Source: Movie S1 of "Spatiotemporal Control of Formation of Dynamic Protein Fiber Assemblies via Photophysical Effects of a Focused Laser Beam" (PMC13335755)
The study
The authors focus a continuous 1064 nm laser at the air/solution interface of droplets of purified porcine brain tubulin, and film what the optical force and local heating do to the protein. There are no cells.

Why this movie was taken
It is part of the basic description of single-point irradiation. The droplet holds 20 µM tubulin (a small fraction carrying Alexa 488) with GTP in water-based buffer at room temperature, without kinesin or ATP. The laser (1 W) is focused on the top surface of the droplet, switched on at 0 s and off at 120 s. Single panel, grey-scale transmission image from a laser-scanning confocal microscope; no fluorescence is shown. The printed clock, read as min:s, runs from -00:30 to 03:17, about 4.5 s per frame. No scale bar or laser-position mark is visible in the supplied frames. Movie S15 is also said to match this experiment; it is unclear how the two differ.

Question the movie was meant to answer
What, if anything, changes at the droplet surface before, during and after irradiation, and where?

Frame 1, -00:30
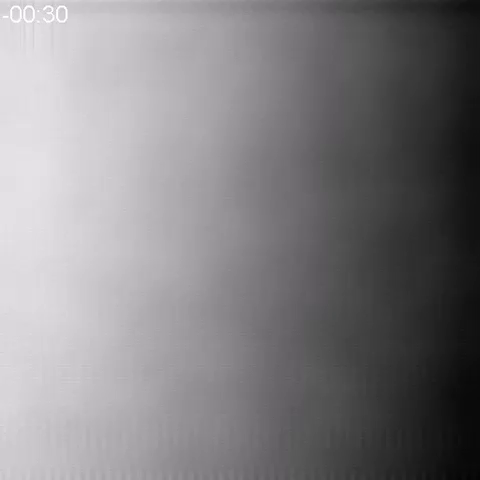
The system is purified brain tubulin in a buffer droplet, with no cells, motors or ATP. Each αβ-tubulin dimer binds GTP and can add end-on and side-by-side to others to build a microtubule, whose GTP is hydrolysed after incorporation. In other work, assembly depends steeply on concentration and temperature: around 20 µM, growth from existing ends is possible, but spontaneous nucleation is slow at room temperature and much favoured near 37 °C. Proteins also tend to adsorb at air/water interfaces, so a tubulin-enriched film probably coats the droplet surface.

The laser will test this surface in two ways at once. Its optical gradient can draw in protein, more effectively clusters than single dimers, while water absorbs 1064 nm light and warms locally. Warming could promote polymerisation, drive surface flow or, if strong enough, denature tubulin into aggregates; transmission contrast alone may not separate these outcomes.

Thirty seconds before irradiation, the tubulin shows no assembly large or dense enough to scatter light: the surface is featureless, without fibers, particles or a local patch. The broad shading probably comes from illumination and droplet curvature, not protein distribution. Dimers, small oligomers, sparse single microtubules and a uniform film could all be present yet unseen.

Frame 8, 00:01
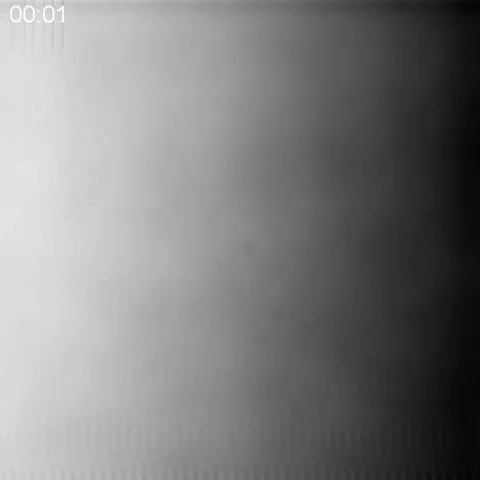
Tubulin at the droplet surface stays without visible assembly for the whole half-minute before irradiation, so room temperature and the interface alone do not produce light-scattering structures on this timescale. Just after the laser comes on, the surface shows its first local change: a faint, tiny dark spot near the middle of the field, absent at -00:03 and presumably at the laser focus. A companion fluorescence recording with the same clock and outline first lights up at this place at 00:01, so the spot marks labelled tubulin gathering and not only light bent by a heated or deformed surface.

About a second is very short for microtubules to nucleate and grow into something visible, even in warmed solution. More likely, the optical gradient is gathering tubulin clusters already present in the surface film, or heat is starting to aggregate protein there. In other optical traps, 1064 nm light warms water by roughly 1-4 °C per 100 mW, within milliseconds near the focus (PMC5700206). If most of the 1 W reaches the sample, warming by 10-40 °C is possible, enough to favour polymerisation or begin denaturation. No fibers extend from the spot, and the surrounding surface is unchanged.

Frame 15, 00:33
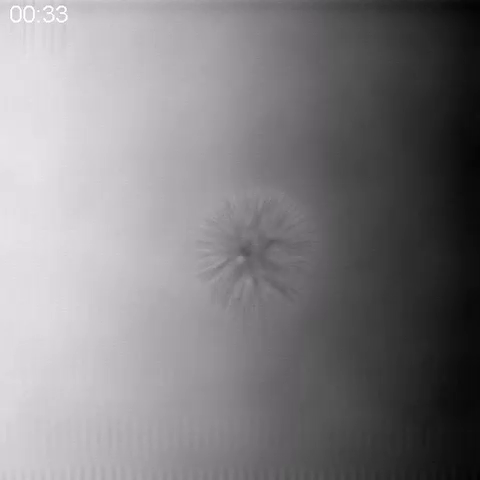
Tubulin at the surface is now building a lasting assembly that spreads outward from the presumed laser focus: a mottled disc by 00:06, radial streaks by 00:11, and by 00:33 a fringed rosette around a dark core. The companion fluorescence recording shows labelled tubulin filling this disc and growing with it, only slightly brighter at the core, so the rosette is accumulated protein rather than an optical pattern from warmed water.

The front slows: the diameter more than doubles between 00:06 and 00:33, but area rises roughly steadily, as if protein arrives at a near-constant rate or spreads diffusively. Several streaks keep their angular positions as the rim advances, suggesting solid, radially aligned bundles rather than passing flow. Probably the laser concentrates tubulin at the core and new protein joins at the rim. In other work, warmed tubulin droplets form radial microtubule spherulites, but at 45 µM or more and over minutes (PMC7147791). Microtubules are therefore possible, while elongated aggregates or wrinkles in a protein film could look alike. A separate companion run, apparently viewed between crossed polarizers, shows a four-armed dark cross in such a growing disc, which favours ordered material without naming the polymer. Beyond the rosette, the surface stays featureless.

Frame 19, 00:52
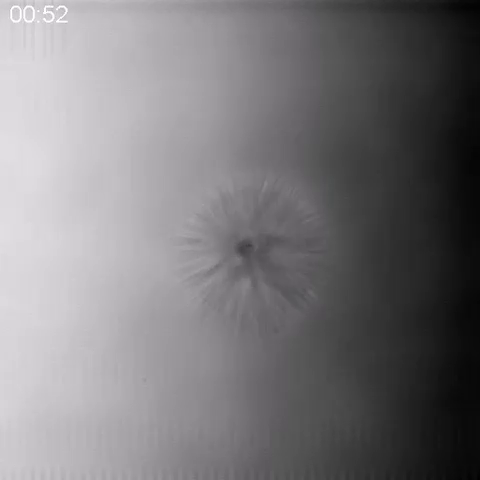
Tubulin keeps joining the surface assembly while the laser stays on, and the assembly is now changing at both its rim and its core. The rosette widens by roughly a quarter between 00:33 and 00:52, so its area keeps rising about in proportion to time, which fits a steady protein supply or diffusive spreading.

The core becomes broader and darker, most clearly between 00:38 and 00:42, when a small bright fleck that had sat beside it fades. Labelled tubulin in the companion fluorescence recording does not follow this change: the core stays about 15% brighter than the material around it, as it was at 00:33. Extra packing of protein at the focus is therefore not supported. A change in surface curvature, or stronger scattering from locally denatured protein, could darken the core instead.

The earlier idea that new protein joins only at the rim now looks too simple. The fringe lengthens, but some inner streaks, notably one to the lower left, also appear to shift away from the core. Material may be added near the focus and push older material outward, although changing contrast along fixed streaks could mimic this. Polymer identity remains unresolved.

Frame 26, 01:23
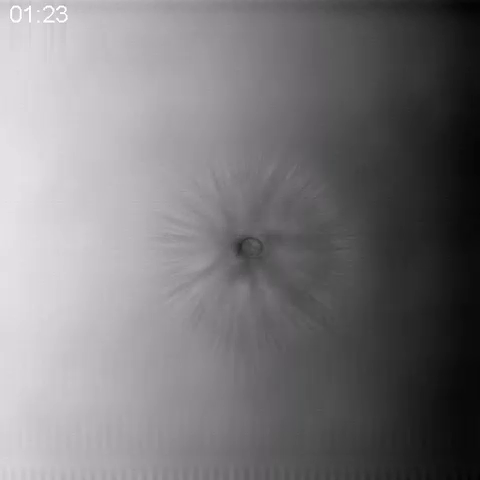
The tubulin assembly keeps expanding under the laser while its centre reorganises into a distinct, sharply bounded body. The rosette widens by about a quarter, so its area still rises roughly in proportion to time: protein supply or diffusive spreading has not visibly run down. The main streaks keep their angular positions and reach farther out, so the radial order is preserved; tip growth and outward pushing of older material both remain possible.

At the core, a small bright feature appears beside the dark spot by 01:01, becomes rounded by 01:10, and by 01:23 is a clear ring enclosing a lighter interior, with dark material left along one side. Its edge must bend light, but labelled tubulin in the companion fluorescence recording changes little there: the focus stays roughly 15% brighter than its surroundings before and after the ring appears. Neither an empty hole in the protein film nor a strongly concentrated condensate fits that. A heat-driven dimple or bulge in a continuous film, a small bubble against it, or a weakly enriched gel or condensate could give the same ring.

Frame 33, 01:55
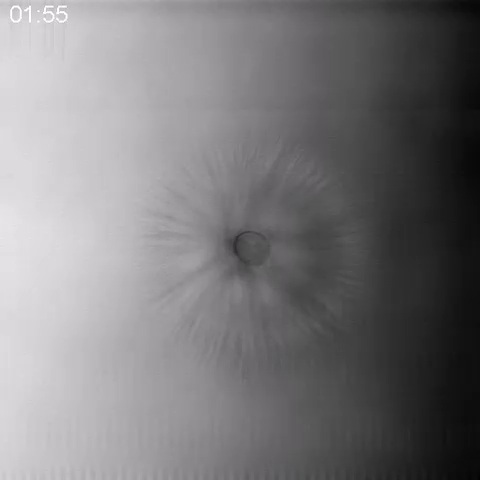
Tubulin keeps joining the assembly through nearly the whole irradiation, and the body at the focus now grows proportionally faster than the rosette around it. The ring widens progressively from 01:23 to 01:55, by roughly two thirds, while the rosette widens by only about 15-20%, so its area still rises roughly with time.

The ring stays smooth and nearly circular as it grows, with an even interior that lacks radial streaks. That suggests surface tension shapes its edge, so a fluid boundary fits better than a stiff gel. Labelled tubulin fills the ring in the companion fluorescence recording and is about 15% brighter inside than just outside, which argues against an open hole in the film. A slightly enriched liquid condensate, a dimple or bulge in the film, or a flattened bubble against it all remain possible; the darker rim on one side may only reflect uneven illumination.

Fringe streaks again lie farther out in the same directions, leaving a smoother zone inside. The ring's expansion covers only a small fraction of the area gained, so its displacement alone cannot drive the front; continued protein supply, probably with some outward transport, is still needed.

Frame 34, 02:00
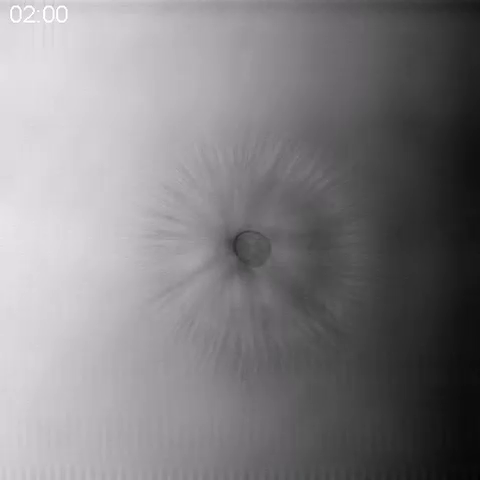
The tubulin assembly reaches the end of irradiation with its organisation intact and no sudden change. The rosette's extent is nearly unchanged over these five seconds, and the central ring is at most slightly wider. The upper fringe streaks look crisper, but without a clear advance this may only be a contrast change. So little change fits the slow late growth and does not show that assembly has stopped.

The clock reads the nominal switch-off time, but a slowly scanned frame cannot show whether the laser was still on. What follows is therefore the useful test: local heat should dissipate quickly, so a heat-driven dimple should fade, whereas linked bundles or denatured aggregates should persist. Microtubules could persist too, or shorten gradually on cooling.

The ring's roundness indicates a fluid boundary, but it cannot tell a condensate from a dimple or a bubble.

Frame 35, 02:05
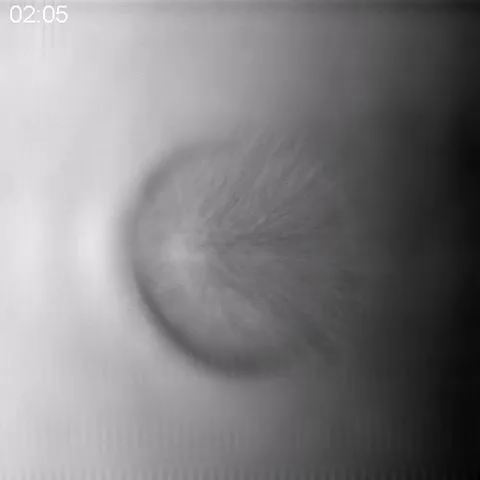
The tubulin assembly deforms abruptly within about five seconds of the nominal switch-off, showing that its shape depended on the laser as well as on accumulated protein. The smooth central ring is gone, and the surviving streaks converge on a point displaced about a sixth of the rosette's diameter toward its left edge, while the footprint changes far less.

In the companion fluorescence recording, the labelled tubulin dims across the disc, but unevenly: to about a quarter of its brightness on the left and half on the right. Such one-sided loss in a single frame fits a sheet tilting or bulging out of the focal section better than protein dispersing. Probably, loss of optical force and local heat released stresses holding the surface assembly flat, letting interfacial tension pull it. The broad dark rim, with brightening just outside it, suggests a newly curved surface bending light, and could hide the left-hand streaks.

Such rapid ring loss favours a laser-sustained dimple or bubble over a stable condensate, although a condensate could have spread or moved out of focus. Streaks persisting on the right show that cooling has not erased the assembly, but do not identify microtubules.

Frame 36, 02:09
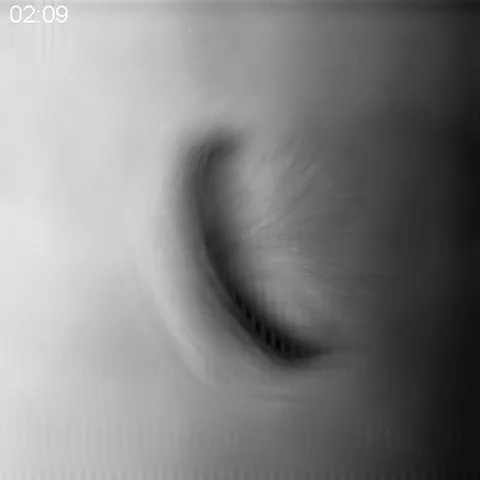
The tubulin assembly keeps deforming after the nominal switch-off, and now its outline changes as well as its interior. Its dark left rim moves inward by roughly three tenths of the rosette's width in about four seconds, and becomes a broad, much darker crescent. A faint pale arc lies outside it. The point where the streaks converge also moves rightward, undoing part of its earlier displacement.

The companion fluorescence recording shows labelled tubulin in the focal section only on the far side of the sheet, right of the crescent, while the crescent's side has gone almost dark. The two sides therefore lie at different depths: the protein-rich sheet is probably steeply tilted or bent, and the crescent is a slope that deflects light rather than a dense bundle. Capillary forces reshaping the surface could do this. Seen from above, a tilting sheet also looks narrower, so the moving edge does not prove contraction.

Radial streaks survive beside the moving edge, which argues against wholesale disassembly on cooling and suggests a mechanically connected sheet. The regular bars across the crescent are probably an imaging artefact, not fibers.

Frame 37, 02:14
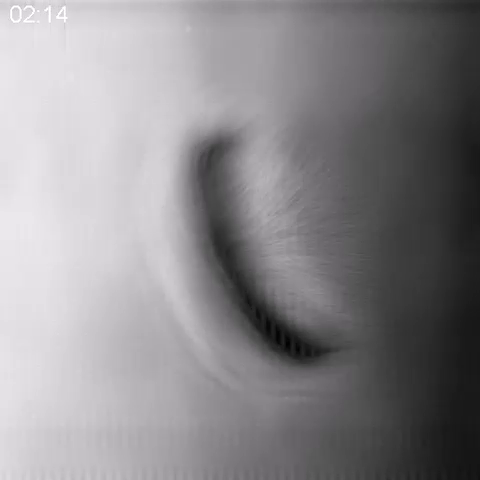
The tubulin sheet now moves far less sideways: the dark crescent shifts rightward by only about a twentieth of the rosette's width, against roughly three tenths in the previous interval, and keeps nearly the same length and curvature. The pale arc outside it moves the same way and somewhat farther, closing the gap by about a tenth. Crescent and arc therefore probably belong to one curved surface profile, and the arc does not mark the rosette's old edge. The sharp slowing fits a surface relaxing toward a new capillary balance after the laser's force and heat are gone, although slow drift of the whole droplet surface could add to the shift.

Labelled tubulin in the companion fluorescence recording stays in focus on the far side and brightens there, so the sheet is still steeply inclined. Fine radial streaks look crisper beside the crescent, probably because slower motion or a better focal position resolves them, not because new polymer formed. Their persistence about 14 s after nominal switch-off again shows linked material outlasting the heat. Stable aggregates or microtubules that survive at room temperature would both fit.

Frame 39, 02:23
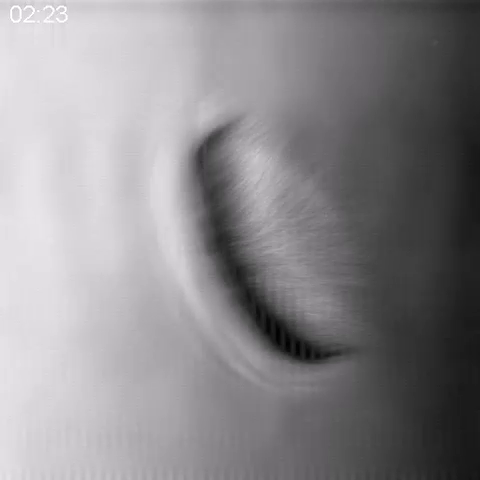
The tubulin sheet is changing its depth relative to the focal section more than it is moving sideways. In the companion fluorescence recording, the band of labelled tubulin in focus travels from the far side about halfway to the crescent between 02:14 and 02:23, as expected if the focal section slides along a sloping sheet. The sheet itself may be rising, sinking or changing tilt; a shift of the microscope's focus would look the same.

The transmission changes fit this. The lower part of the dark crescent stays nearly in place while its upper end sharpens and reaches farther around the sheet. The pale arc draws inward, narrowing the gap by roughly a fifth, as fringes do when an edge nears focus. Tighter bending of the surface is possible but not needed.

The apparent meeting point of the streaks moves progressively toward the crescent, by about a tenth of the rosette's width, and some streaks now run into its dark inner slope. Deeper streaks may be coming into view, or linked material may be sliding toward the slope. Streaks remain abundant about 23 s after nominal switch-off, so there is no sign of rapid disassembly on cooling. Slow microtubule shortening could still be hidden.

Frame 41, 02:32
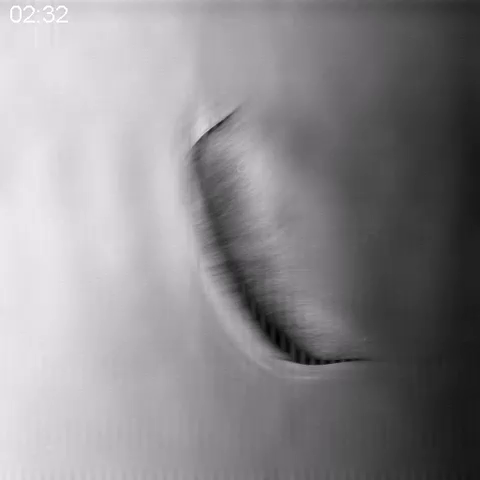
The tubulin sheet remains one connected body half a minute after the nominal switch-off, and its steep side is approaching the focal section. Both ends of the dark crescent sharpen into thin lines, the upper one straightening to a corner, while the pale arc closes roughly a third of its remaining gap. Such fringes converge when an edge nears focus. Labelled tubulin in the companion fluorescence recording agrees: its bright band has now moved almost onto the crescent.

Streaks first cross the crescent near its middle by 02:27, and by 02:32 many run through it to its outer side, where some labelled tubulin also seems to continue. The crescent is therefore probably a steep slope within a continuous sheet, not its free left edge, unless the sheet has slid outward.

Streaks on the far side fade meanwhile, as the fluorescent band leaves that side and gathers at the slope. Loss of focus there explains the fading better than cooling-induced disassembly, and neighbouring streaks stay crisp, but local microtubule loss cannot be excluded. Whether the sheet is changing height or the microscope is being refocused is not shown.

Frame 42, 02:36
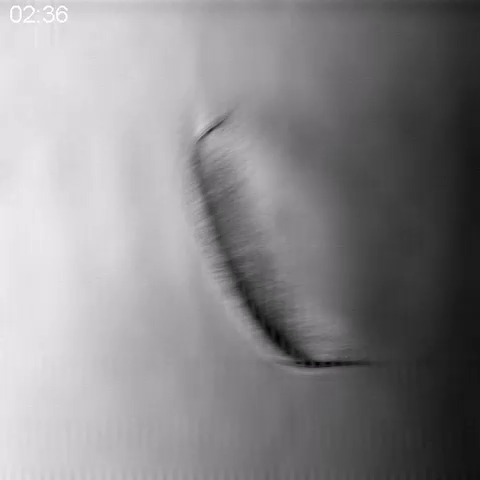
The tubulin sheet's steep side comes into focus, so its shape can be read more directly: a long, nearly straight edge or crease with a corner at each end. The broad dark crescent narrows toward a line, and at its lower end the rounded bend becomes an angular corner, matching the one above. Much of this sharpening is probably optical, because the brightest band of labelled tubulin in the companion fluorescence recording now lies almost on the line. The protein itself is also angular at the upper corner there, so the corner is not only bent light. Surface tension alone would tend to round it; a solid sheet of linked bundles can hold a fold.

Fine streaks now flank the line along most of its length and reach into the zone where the smooth pale arc was, which has largely disappeared. Many keep similar directions on both sides, strengthening the view that the line crosses continuous material. The outer streaks could instead be bundle ends at a free edge, newly in focus.

The line itself moves little, so this is mainly a height or focus change. Abundant streaks about 36 s after nominal switch-off still show no wholesale disassembly on cooling.

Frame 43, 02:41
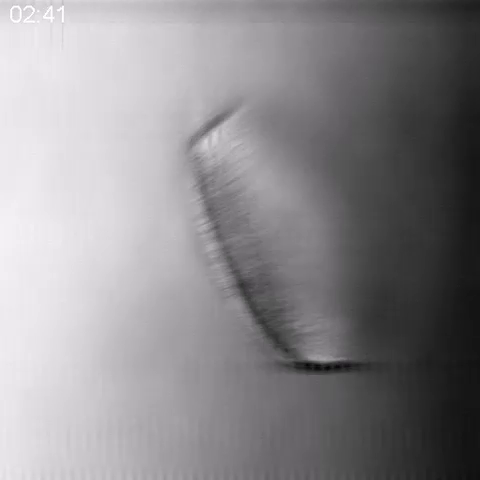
The tubulin sheet keeps adjusting its height or tilt relative to focus, with little sideways movement. The long middle line stays nearly in place but becomes thinner and paler, especially in its lower half, while the short segments beyond both corners thicken and blur. Opposite changes within about four seconds suggest that different parts pass through focus. In the companion fluorescence recording, the labelled band is now narrower and brighter and lies on the line itself, so the focal section cuts the steep side there. The corners remain angular, which still favours a stiff, connected film over a fluid surface.

Short streaks now appear inside the upper corner, at a steep angle to those beside the long line. They could be bundles fanning around the bend, or pleats where the sheet is compressed. The streaks outside the line are brighter but still end in a narrow fringe, so a free edge remains possible. About 41 s after nominal switch-off, the linked material persists without wholesale disassembly.

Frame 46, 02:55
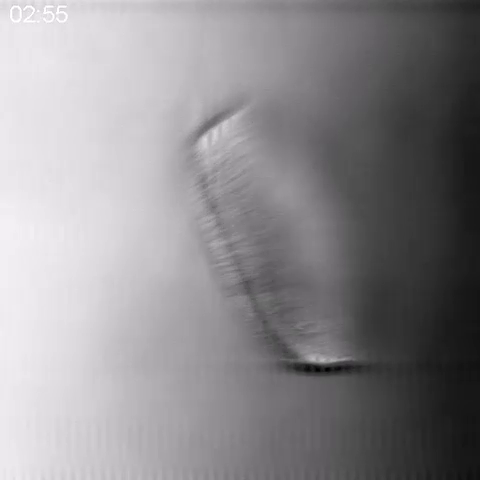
The tubulin sheet now holds its position while its optical relief keeps changing, so the large post-laser rearrangement has nearly stopped. The long dark line fades and breaks up gradually, without shifting, while a notch among the outer streaks stays in place. A slope that is flattening, or an edge passing through best focus, would both lose contrast this way. Labelled tubulin in the companion fluorescence recording supports a small depth or tilt change: its band keeps its outline but slides slightly inward from the line. Disassembly is less likely because the neighbouring streaks remain crisp.

As the line fades, streaks become visible outside it along more of its lower half, and some appear to cross it. This supports a crease within continuous material. The outer streaks end along a fairly even boundary parallel to the line, possibly the sheet's true edge or a narrow folded-over lip.

The end segments thicken and bow, and the upper corner softens, so the angular corners are only modest evidence for stiffness. About 55 s after nominal switch-off, the aligned material still persists, which fits stable aggregates or bundled microtubules.

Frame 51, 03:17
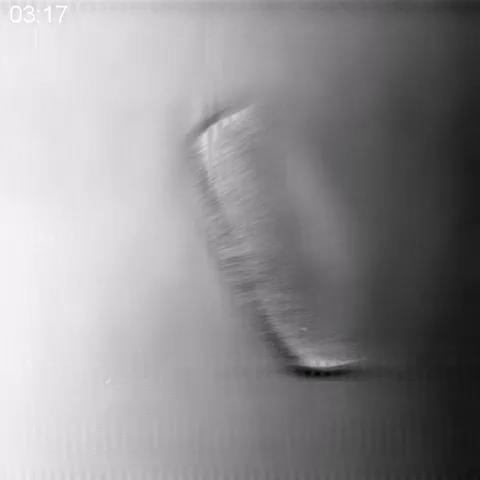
The tubulin sheet holds its place to the end of the movie, about 77 s after nominal switch-off, while its relief keeps changing slowly. The middle of the dark line fades until streaks run without a visible break across its former position. This strengthens the view that the line was a slope or crease in continuous material, not a cut or free edge. Nearer the lower corner, the line instead broadens and darkens, and the bright outer strip dims. The sheet is therefore probably still flexing or tilting, or the droplet surface is slowly changing height, rather than simply flattening.

Steep streaks inside the upper corner lengthen, probably as pleats or bundles come into focus; new polymer growth is not needed to explain them. Labelled tubulin in the companion fluorescence recording keeps its shape but dims by about 15% since 02:55. Photobleaching or a slope change would do this, and slow loss of polymer is not excluded.

The movie thus shows a local, laser-started protein assembly whose round shape needed irradiation but whose linked material did not. That persistence, with the tubulin signal in it, rules against a purely thermal optical effect, but cannot separate room-temperature-stable microtubules from denatured or other aggregates.

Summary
Purified tubulin shows no visible assembly at the droplet surface from -00:30 to -00:03. At 00:01, a faint spot appears at the presumed laser focus, and by 00:33 a radially streaked rosette surrounds it. A companion fluorescence recording with the same clock and outline shows labelled tubulin at the spot from 00:01 and filling the rosette, so protein gathers there. The rosette's area rises in proportion to time, which fits steady protein supply or diffusive spreading. Optical gathering, heating and surface flow could each contribute. From about 01:01, a smooth ring forms at the centre and widens until near 02:00. Tubulin inside it is only about 15% brighter than outside, so it is not an open hole; a dimple, bubble or weak condensate remains possible.

Within about five seconds of nominal switch-off, the ring is gone and the streaks are displaced. By 02:09, a dark crescent crosses the assembly. Labelled tubulin then leaves the focal section on one side, and the band in focus sweeps back to the crescent by 02:41, so the sheet is probably steeply tilted or bent. Part of the later change is height or focus. At 03:17 aligned streaks remain: irradiation sustained the round shape but was not needed to hold the material together. The polymer's identity stays unresolved.

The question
The movie answers most of this. Before irradiation, nothing visible changes (-00:30 to -00:03). During irradiation, material accumulates around one point near the middle of the field: a spot at 00:01, a rosette by 00:33, and a ringed centre by 01:23. After nominal switch-off, the same region deforms (02:05, 02:09), and streaked material persists to 03:17. Movie S15 shows the same run with less compression and continues to 04:26, with the streaks still present.

The timing, place and persistence are clear. No mark confirms the laser position, and no tubulin-free or other-protein control was identified among the movies checked. Transmission contrast cannot show whether the streaks are microtubules, denatured aggregates or wrinkles, nor separate optical force from heating. Changes of sheet height, or of microscope focus, also limit the reading after 02:05.

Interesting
1. After switch-off the sheet seems to tilt or bend rather than contract. The focused band of labelled tubulin moves from the far side to the crescent, and late changes in S15 that look like refocusing bring back the broad crescent and pale arc. The final band is only about a tenth longer than the faint fluorescent fringe already present at 02:00, so little spreading is needed. Moderate to high confidence in depth change, low in its cause. Fluorescence z-stacks across switch-off would map the sheet's shape.

2. The central ring grows smoothly, then is gone by 02:05, while tubulin inside it is barely enriched. This favours a laser-sustained dimple or bubble over a dense, stable condensate. Moderate confidence in laser dependence, low in identity. Surface-height interferometry and repeated laser pulses would help.

3. Streaks survive at least 77 s at room temperature, which fits bundled microtubules or irreversible aggregates. A separate companion run, apparently between crossed polarizers, shows a four-armed dark cross during irradiation and lasting birefringence afterward, so aligned material is likely. In other work, radial microtubule spherulites show such crosses and vanish within 5 min on ice (PMC7147791). High confidence in persistence, low in identity. Cooling on ice, calcium, nocodazole, GDP-tubulin and an albumin control would test this, with electron microscopy to look for microtubule walls.

